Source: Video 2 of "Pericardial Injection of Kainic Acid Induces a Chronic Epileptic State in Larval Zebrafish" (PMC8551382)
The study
The authors inject kainic acid, a glutamate-receptor agonist used in rodent epilepsy research, into the pericardium of zebrafish larvae at 3 days post fertilization (5 mg/kg in the main experiments), then examine the brain and behaviour over the following days.

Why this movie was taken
It is one of a set recording the free movement of single larvae injected with kainic acid or with vehicle. By its number, this one should be a kainic acid-injected larva. Larvae are of the nacre line. The exact day after injection is not stated. One larva is in a round glass well (inner diameter 7 mm, depth 2 mm) with embryo medium, filmed through a stereomicroscope. Greyscale transmitted light, no fluorescent marker, single panel. Methods give 20 s of filming, 100 ms exposure and 200 ms interval; playback speed is not stated. No clock or scale bar is visible.

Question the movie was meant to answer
How do the body, tail and fins of the larva move, if at all, and does its position or posture in the well change?

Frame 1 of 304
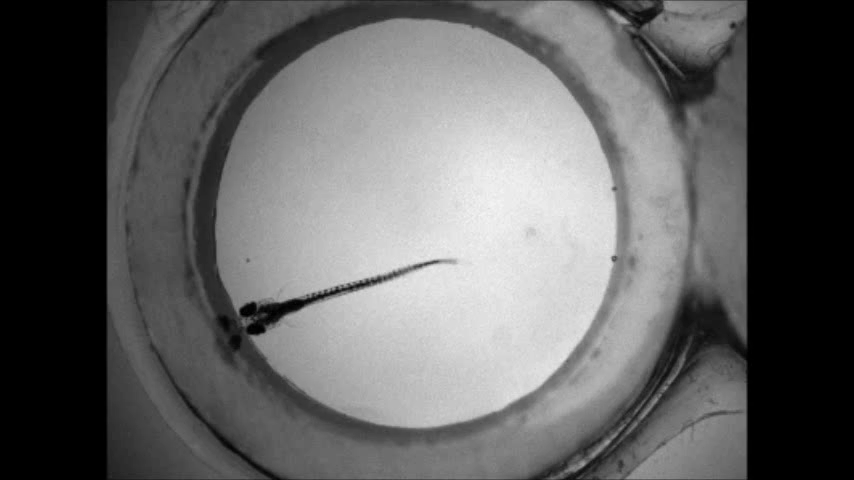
A zebrafish larva a few days old moves by a chain that runs from brain to muscle. Reticulospinal neurons in the hindbrain drive spinal central pattern generators, whose motor neurons contract the segmented trunk myotomes on alternating sides, while the pectoral fins and vestibular reflexes help with slow swimming and balance. In other larvae, swimming at 2-3 days comes in rare episodes lasting seconds, and by 4-5 days in frequent episodes of a few hundred milliseconds separated by glides [PMC7029186]; either may apply here, since the age at filming is not stated. Kainic acid opens AMPA- and kainate-type glutamate receptors, so it can overexcite these circuits, and strong overactivation can injure neurons [PMC3131729]. The movie asks what motor output remains at an unstated time after the injection, presumably in a kainic acid-treated fish.

The larva is upright, belly down: both eyes, dark with retinal pigment that nacre fish keep while lacking body melanophores, sit symmetrically either side of the head. Its snout meets the well wall, which mirrors the eyes. The trunk is nearly straight, its repeating segments visible, with only a slight bend near the tail tip, and faint outlines beside the trunk are probably pectoral fins held out. This posture shows no strong body contraction or loss of balance, but a single frame cannot separate a normal pause between bouts from paralysis, or show whether the fish swam to the wall.

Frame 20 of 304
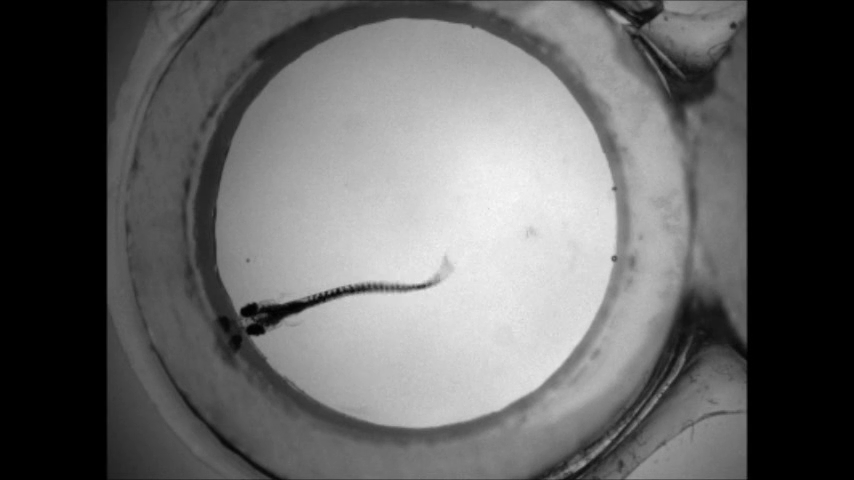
The larva is not paralysed: its spinal circuits still drive the trunk myotomes in short, repeated tail movements to both flanks. The body lies straight for about half a second, the tail sweeps to one flank, straightens, and then throws the body into an S toward the other flank, with opposite curves in the trunk and tail. Such curves are expected when left and right myotomes are active at different levels, and in other larvae of 4-5 days the S shape is the normal form of slow swimming. The sharp kink at the tail fin is probably passive, because no trunk muscle reaches that far [PMC8921517]. The slight tail bend in the first frame was probably part of this activity rather than a resting posture.

The head stays upright against the wall and does not measurably move, perhaps because the wall blocks forward thrust. Larval tails normally beat at 20-40 Hz [PMC7029186], so several cycles would fill a 100 ms exposure and blur into a symmetrical fan. The first sweep instead smears to one side only. Either these bends are slower than normal or the working exposure is shorter than stated; the sampling cannot decide, nor separate weak swimming from seizure-like twitching.

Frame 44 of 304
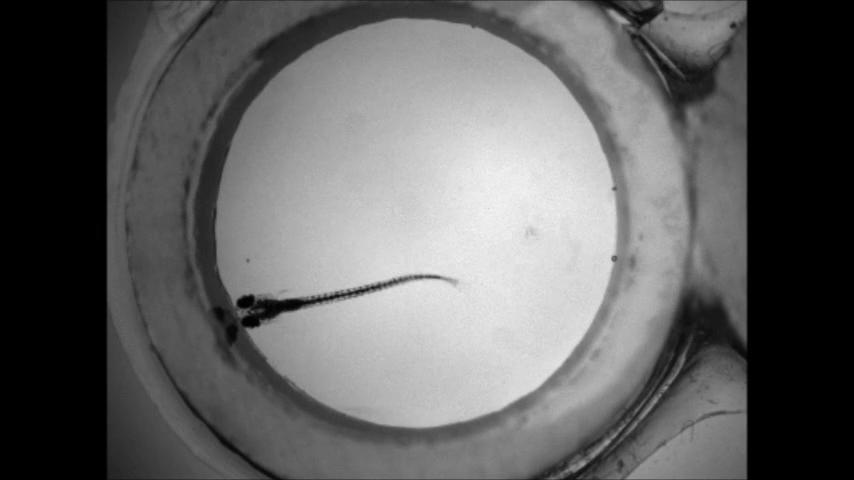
The larva's spinal motor circuits produce their strongest bend so far within a run of separate efforts. The S shape persists into the next sampled posture and relaxes, and from a straight body the tail is then driven hard to the same flank: the rear third sweeps through a wide smear while its tip stays sharper, and the rest of the trunk curves slightly the other way. The body straightens, bends mildly to that flank again, lies straight through two sampled postures, and finally curves to the opposite flank. A true midline crossing should blur, so the sharp, straight outlines suggest that the myotomes really fall quiet between efforts. Motor neurons and muscle on both flanks work, which argues against one-sided paralysis or a sustained convulsive contraction.

In the last bend the front of the trunk stays straight and only the tail curves. In other larval zebrafish, slow swims similarly concentrate contraction behind the swim bladder [PMC8921517], so this is probably weak forward swimming, though brief twitches remain possible. The upright head slips only about 0.1 mm along the wall; thrust is probably blocked by the wall, weak, or both.

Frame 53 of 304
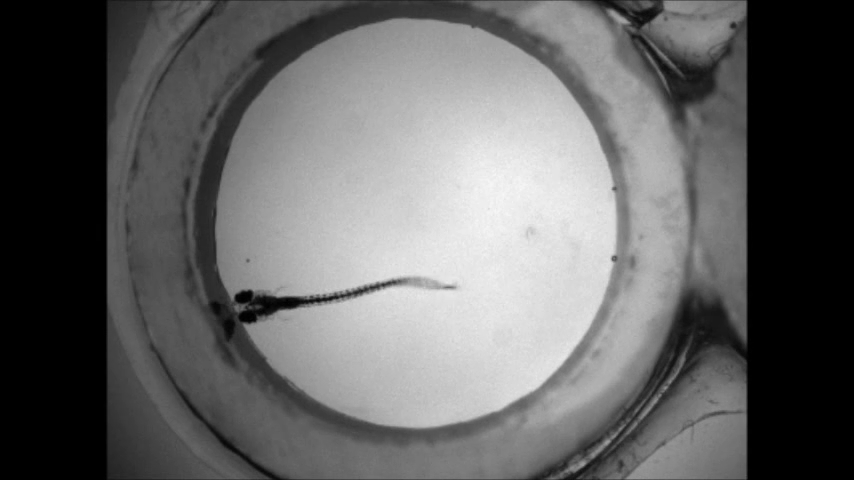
The larva's spinal circuits run through another quiet-then-active cycle: the tail bend relaxes, the body lies straight and sharp, then motor neurons recruit the trunk again. Bending now reaches further forward, with the trunk curving one way and the tail the other, so myotomes on opposite flanks are probably active at different levels, as in a travelling swimming wave.

Two successive sampled postures show nearly the same bend to the same flank. In both, the rear of the tail smears while the front trunk stays sharp, so it is sweeping each time rather than being held, and these are probably separate strokes with an unseen return between them. Beat frequency remains unresolved. If 304 frames cover 20 s, each exposure is repeated three times, so a posture shared by neighbouring frames does not show a held contraction.

The head turns slightly and slips a little along the wall but stays upright. Muscle drive is therefore present with little net travel, consistent with swimming against the wall, although brief drug-induced twitches remain possible.

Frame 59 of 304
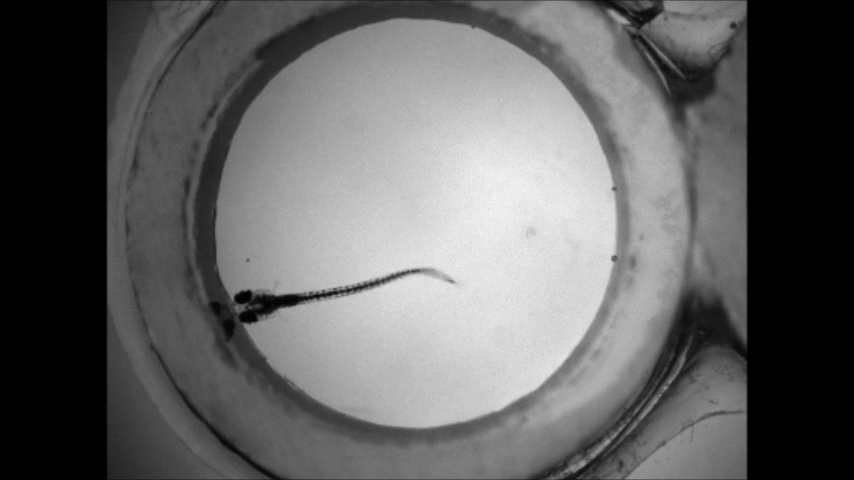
The larva's spinal circuits keep the trunk muscles active without a visible rest: the S-shaped bend deepens as the tail hooks sharply toward one flank, then partly relaxes while the trunk keeps its gentle opposite curve. Motor neurons are probably driving the rear myotomes harder on the inner side of the hook, then easing off. If 304 frames span 20 s, this is only three distinct exposures over roughly 0.4 s.

The hooked tail is fairly sharp except at its fin, so it was probably caught near the turning point of a stroke. All the sampled bends are to one flank, but at normal larval beat rates there is time for several crossings between exposures, so the series cannot separate one slowly easing flexion from repeated beats sampled on the same side. Neither reading identifies a seizure.

A pectoral fin stands out more clearly from the body, so fin motor control probably also persists. The head stays upright at the wall, with no useful travel.

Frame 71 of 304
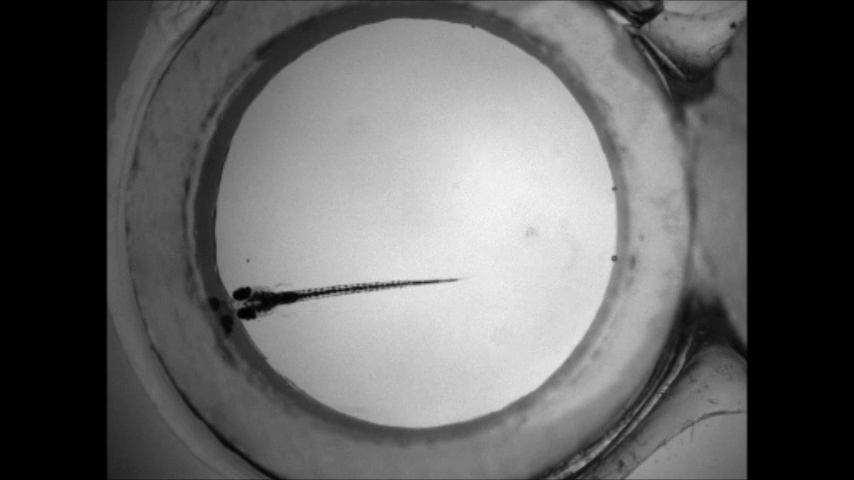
The spinal locomotor circuits fall silent, fire one brief effort, and stop again. The hooked tail relaxes and the body lies straight and sharp. Trunk and tail then bend into a smeared S and are straight again by the next sampled posture. If 304 frames span 20 s, this takes about 0.8 s, and the effort lasts no more than a few tenths of a second, comparable to a normal larval bout. The circuits that end a bout therefore still work, which argues against a sustained seizure here.

The pectoral fins add a clue: one swings out while the tail is hooked, both trail beside the trunk at rest, and one appears partly raised again during the new bend. In other larvae, fins beat with the tail in slow swimming and fold in fast swimming, so this is probably weak, coordinated swimming, though coarse sampling cannot exclude twitches. The upright body pivots only slightly, with its head still at the wall.

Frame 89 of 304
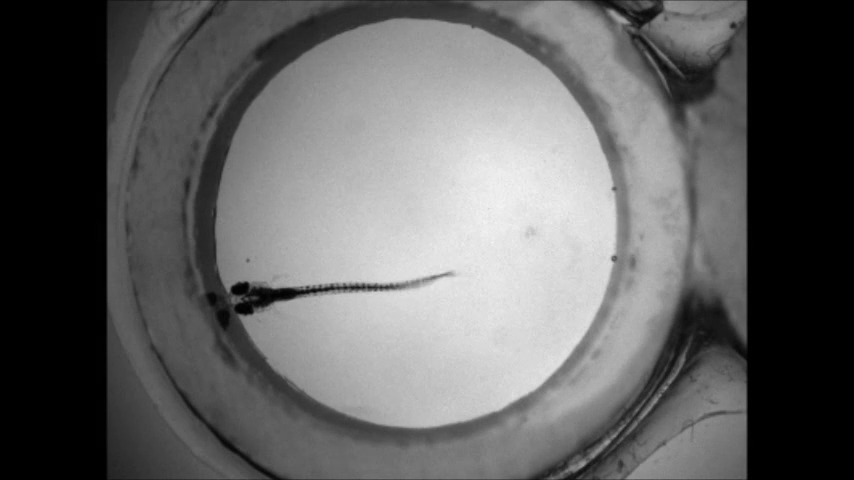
The larva's spinal circuits come out of rest and fire a run of short efforts: the body is straight and quiet, the tail flexes toward one flank, straightens, flexes toward the other, straightens, then flexes to that second side again. If 304 frames span 20 s, the run takes about 1.2 s, with bends roughly 0.4 s apart. The straight postures between them are sharp to the tail tip, so the myotomes probably relax each time rather than beating without pause, though beats between exposures would be missed.

Motor neurons on both sides thus remain recruitable within one run. Bending is again mostly in the rear third, where the first and last flexions smear while the head and front trunk stay sharp, as in slow swimming and unlike a whole-body escape bend. Such closely repeated efforts could be normal pushing against the wall or kainic acid-driven excitability; posture alone cannot decide. The upright head creeps only slightly along the wall, so thrust still yields almost no travel.

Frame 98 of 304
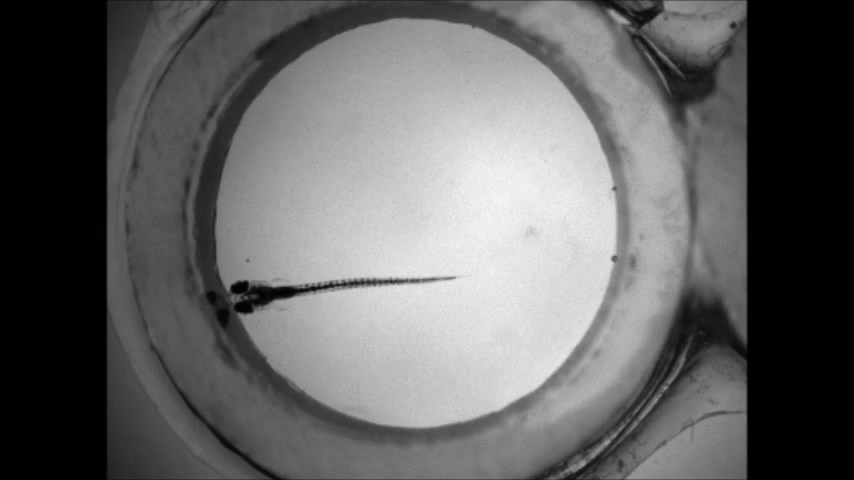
The larva's spinal circuits swing the tail from one flank to the other in consecutive exposures, then let it rest. The flexion smeared in the rear third gives way to an opposite bend that reaches further forward into the trunk, and the body then lies straight and sharp. If 304 frames span 20 s, the reversal takes about 0.2 s. Unlike the previous run, no straight posture is caught between the two bends, so motor drive probably passed straight from one side to the other. In other larvae, commissural inhibitory neurons silence one side while the other contracts; their left-right switching is probably working here too, although a brief pause or extra beats could fall between exposures.

The second bend is sharp except near the tail fin, so the tail was probably slowing at the end of its stroke. The final posture has only a slight trunk curve, too small to call a new effort. The head stays upright at the wall, so this alternation again yields no travel.

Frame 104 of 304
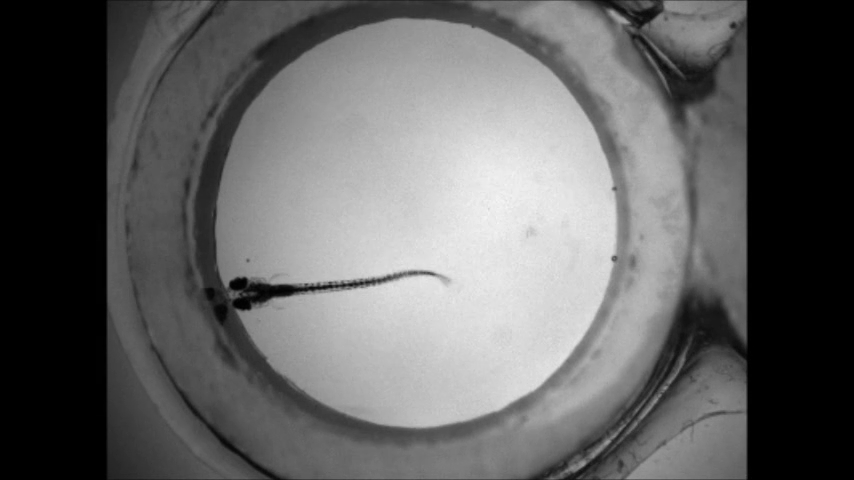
The larva's spinal circuits bring it out of rest into another tail effort, and this one appears graded. The straight body first takes on a mild, sharp curve near the tail tip. In the next sampled posture the bend is much stronger on the same side, with the trunk behind the swim bladder region curving slightly the opposite way. If 304 frames span 20 s, this takes about 0.4 s. Motor neurons may have recruited the rear myotomes weakly and then more strongly, although the two bends could also be separate efforts with unseen beats between them.

Only the tail fin smears, so the body was probably near the end of a stroke. The pectoral fins still trail beside the trunk, one of them only slightly more arched than at rest. The clear outward swing that went with the earlier tail hook is therefore missing, so a strong tail bend does not always come with a visible fin stroke. The upright head slips only slightly along the wall, so thrust still gives almost no travel.

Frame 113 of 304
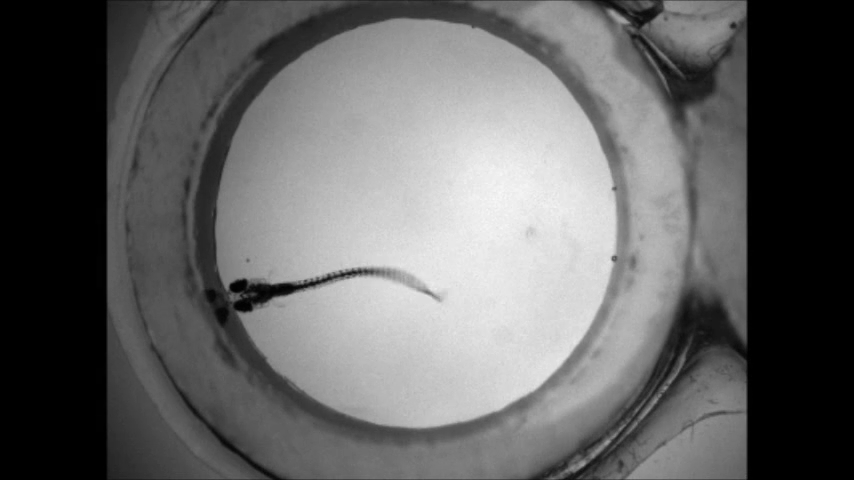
The larva's spinal circuits end the last effort, rest briefly, then launch a stronger one. The tail bend gives way to a straight, sharp body in two successive sampled postures, before the trunk and tail form a broad S. If 304 frames span 20 s, the whole sequence takes about 0.6 s. The tail bends toward the same flank as before, but the curvature now begins much further forward, so motor neurons have probably recruited more trunk myotomes.

The blur is informative: the rear body smears widely, yet the smear narrows just before the tail fin. A tail flapping like a hinge would smear most at its tip. A narrow point suggests that segments moved out of step, as in a wave travelling tailward, which favours swimming over a simple twitch, though one exposure cannot prove it. The head swings only slightly, probably recoiling from the tail, and the upright fish still gains no ground at the wall.

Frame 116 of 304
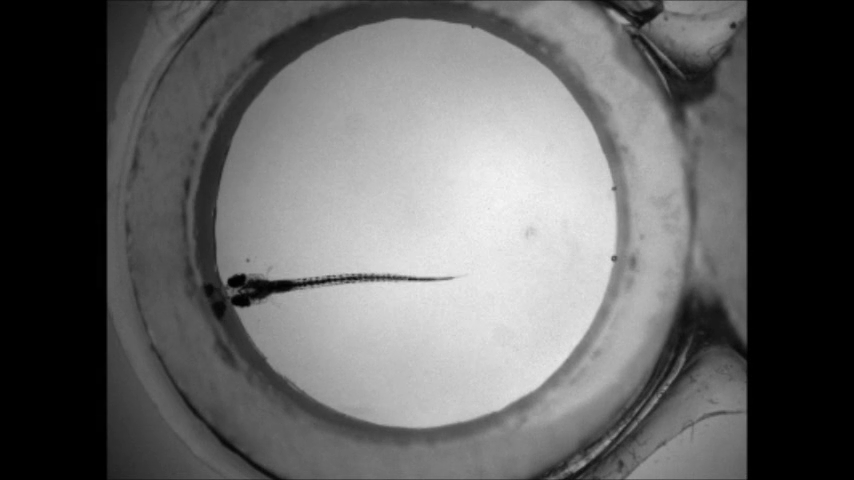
The larva's spinal circuits switch off the stronger effort as quickly as the weaker ones. The broad S gives way, by the next sampled posture, to a nearly straight body that is sharp almost to the tail tip, so the myotomes on both flanks have probably relaxed; a tail still beating through the midline would smear. Straight postures on either side of this bend put the whole effort within about 0.4 s, if 304 frames span 20 s. Recruiting more of the trunk therefore did not build into prolonged or convulsive contraction, although beats between exposures could be missed.

One pectoral fin still stands slightly away from the body, unlike the tucked fins of earlier rests, so fin activity may outlast the tail effort, or this may be only a brief gap between beats. The upright head has slipped slightly sideways along the wall, so even this stronger effort moved the fish very little.

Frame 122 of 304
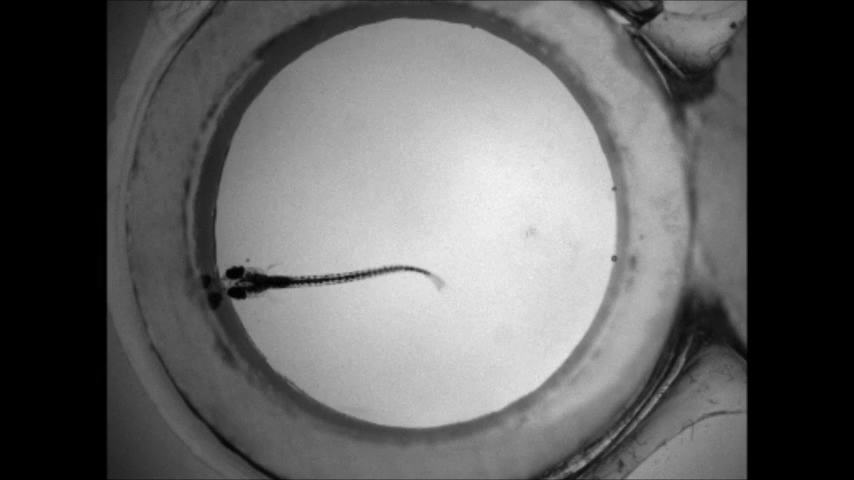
The larva's spinal circuits fire again almost at once, so the straight posture of the last note was a brief gap, not the end of activity. The body next forms an S with the tail hooked to one flank, and in the following sampled posture the hook is still there but more open. If 304 frames span 20 s, these postures are about 0.2 s apart, so this is either one bend easing slowly or separate same-side strokes with an unseen reversal between them.

In the first bend the rear trunk and tail fin smear around a sharper stretch, repeating the earlier sign of segments moving out of step, as in a travelling wave. In the second, only the fin smears much, so trunk movement has probably slowed. One pectoral fin stays out through both gap and bends, so it does not fold at every pause. The upright head slips along the wall, away from the tail's side, probably as recoil, and still gains no forward ground.

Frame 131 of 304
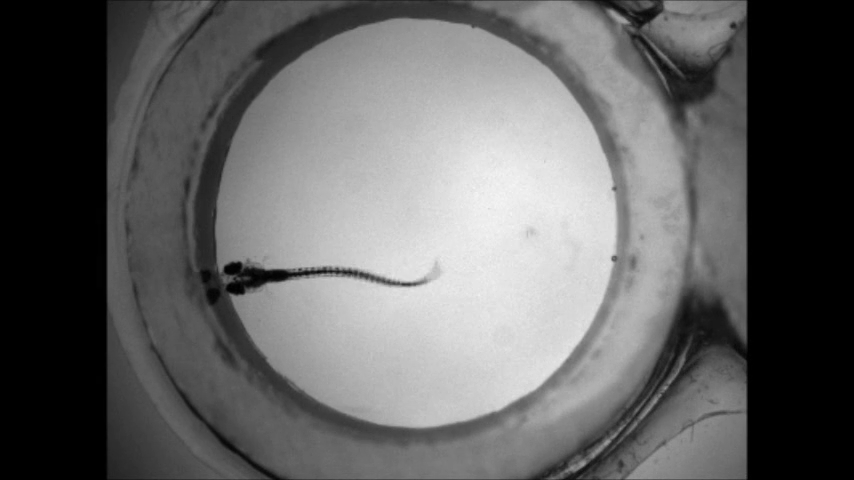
The larva's spinal circuits turn one S-shaped bend into its mirror image, pause, then fire again to the new side. If 304 frames span 20 s, this takes about 0.6 s. In the reversal, both the trunk and tail curves change sign, so motor drive has probably switched sides at several levels of the cord while staying out of step along the body. That supports a coordinated swimming pattern more strongly than the earlier single S shapes, though beats between exposures could be missed.

The rear body smears in the first reversed bend, so it is sweeping fast. The body is then straight and sharp, suggesting the myotomes briefly relax, before a deeper same-side bend in which mainly the tail fin smears, as near the end of a stroke.

The upright head now slips slightly toward the tail's side, so the simple recoil proposed in the last note is less certain; the wall may also be deflecting it. The fish still gains no ground.

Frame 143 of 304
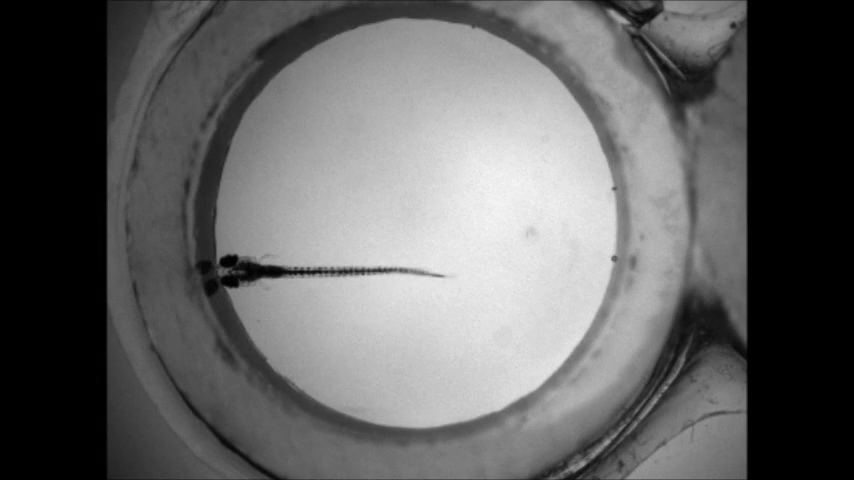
The larva's spinal circuits end the deep S-shaped effort, stay quiet, then begin a small effort on the other side. The body becomes straight and sharp to the tail tip and holds that shape through at least two successive sampled postures, about 0.5 s if 304 frames span 20 s. The myotomes have probably relaxed on both flanks. A pause this long after a strong bend argues again that the excitation stops itself here, rather than running on as a continuous convulsion.

The new bend is confined to the rear third and curves away from the side of the previous tail hook, so motor neurons on that flank have probably been recruited, only weakly. It smears slightly at the bend but little at the tip, which could be a slow or early stroke. The pectoral fins, spread during the S bend, lie further back at rest, repeating the fin-tail link. The upright head slips slightly along the wall without useful travel.

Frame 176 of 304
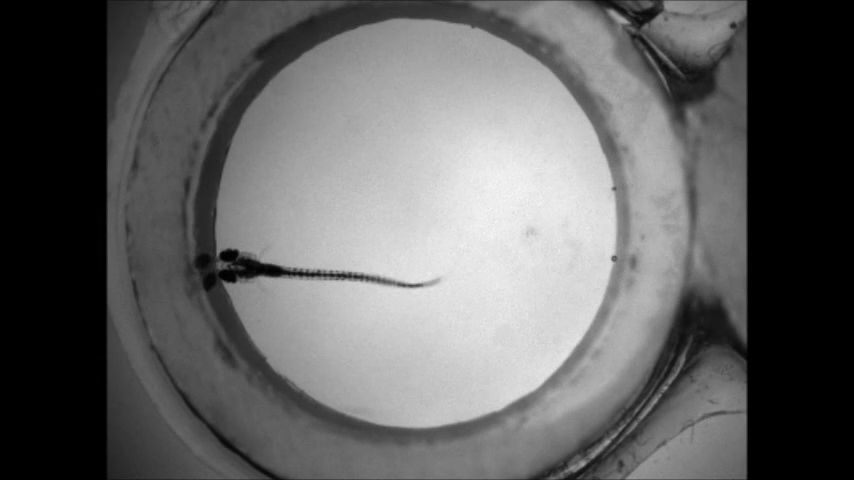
The larva's spinal circuits issue tail efforts to both flanks that vary in strength, and several run on for a few sampled postures before a rest. The weak bend deepens and passes into an S with the tail turned the other way, then the body falls straight. Next the rear third sweeps hard to one flank, the curve shrinks toward the tail tip, and the tail hooks to that flank again before another straight posture. Then the trunk and tail sweep strongly to the opposite flank and, in the next sampled posture, the tail hooks back. If 304 frames span 20 s, all this takes about 2.2 s, the final reversal only 0.2 s. The straight bodies are sharp to the tail tip, so the myotomes probably relax there, and no sweep builds into continuous convulsion.

The strong sweep to the opposite flank smears along the rear trunk but narrows before the fin, again as expected if segments move out of step in a swimming wave. The visible pectoral fin trails beside the trunk during both strong sweeps, while it swings out in the S and in both hooks. The fin-tail link is therefore looser than I suggested. In other larvae fins stop beating during fast swims [PMC3281131], so these may be stronger strokes, or simply another phase of the fin beat.

The upright body pivots slightly about the head, which stays at the wall.

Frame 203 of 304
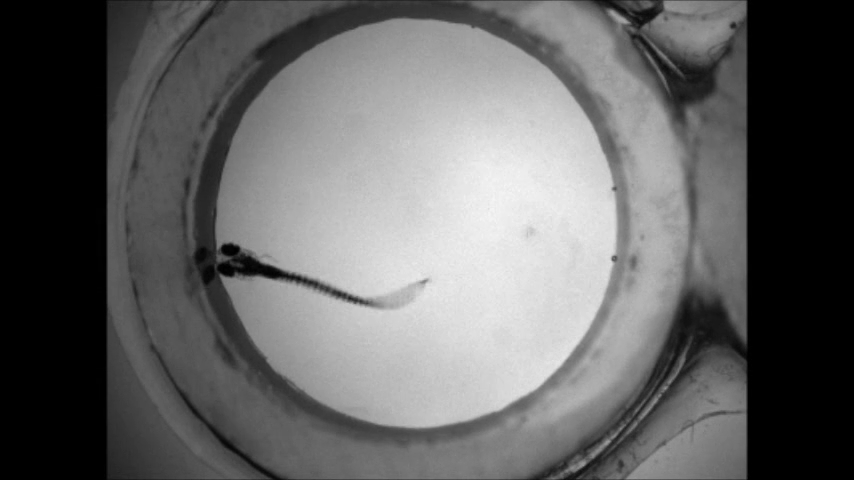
The larva's spinal circuits pass from weak, separate efforts to one of the strongest left-right swings so far. The tail hook relaxes to a straight, sharp body, a brief smeared stroke follows, and the fish rests again with little more than a tip curve. Then the rear body bends hard to one flank; in the next sampled posture the head and whole trunk have turned, with the trunk blurred; and one posture later the rear body is bent hard to the other flank. If 304 frames span 20 s, the two large bends are about 0.4 s apart. Motor neurons have probably recruited more myotomes on each flank in turn, with left-right switching intact, though extra beats could be missed.

In both large bends, the rear trunk smears widely while the tail tip stays comparatively sharp. The tip was probably near a turning point as segments ahead of it swept across, supporting a tailward wave over a hinge-like twitch.

The head axis turns by more than 10 degrees, mostly between the two large bends, so force now reaches the whole body. Yet the upright fish mainly pivots about a head that hardly slips along the wall, gaining no ground.

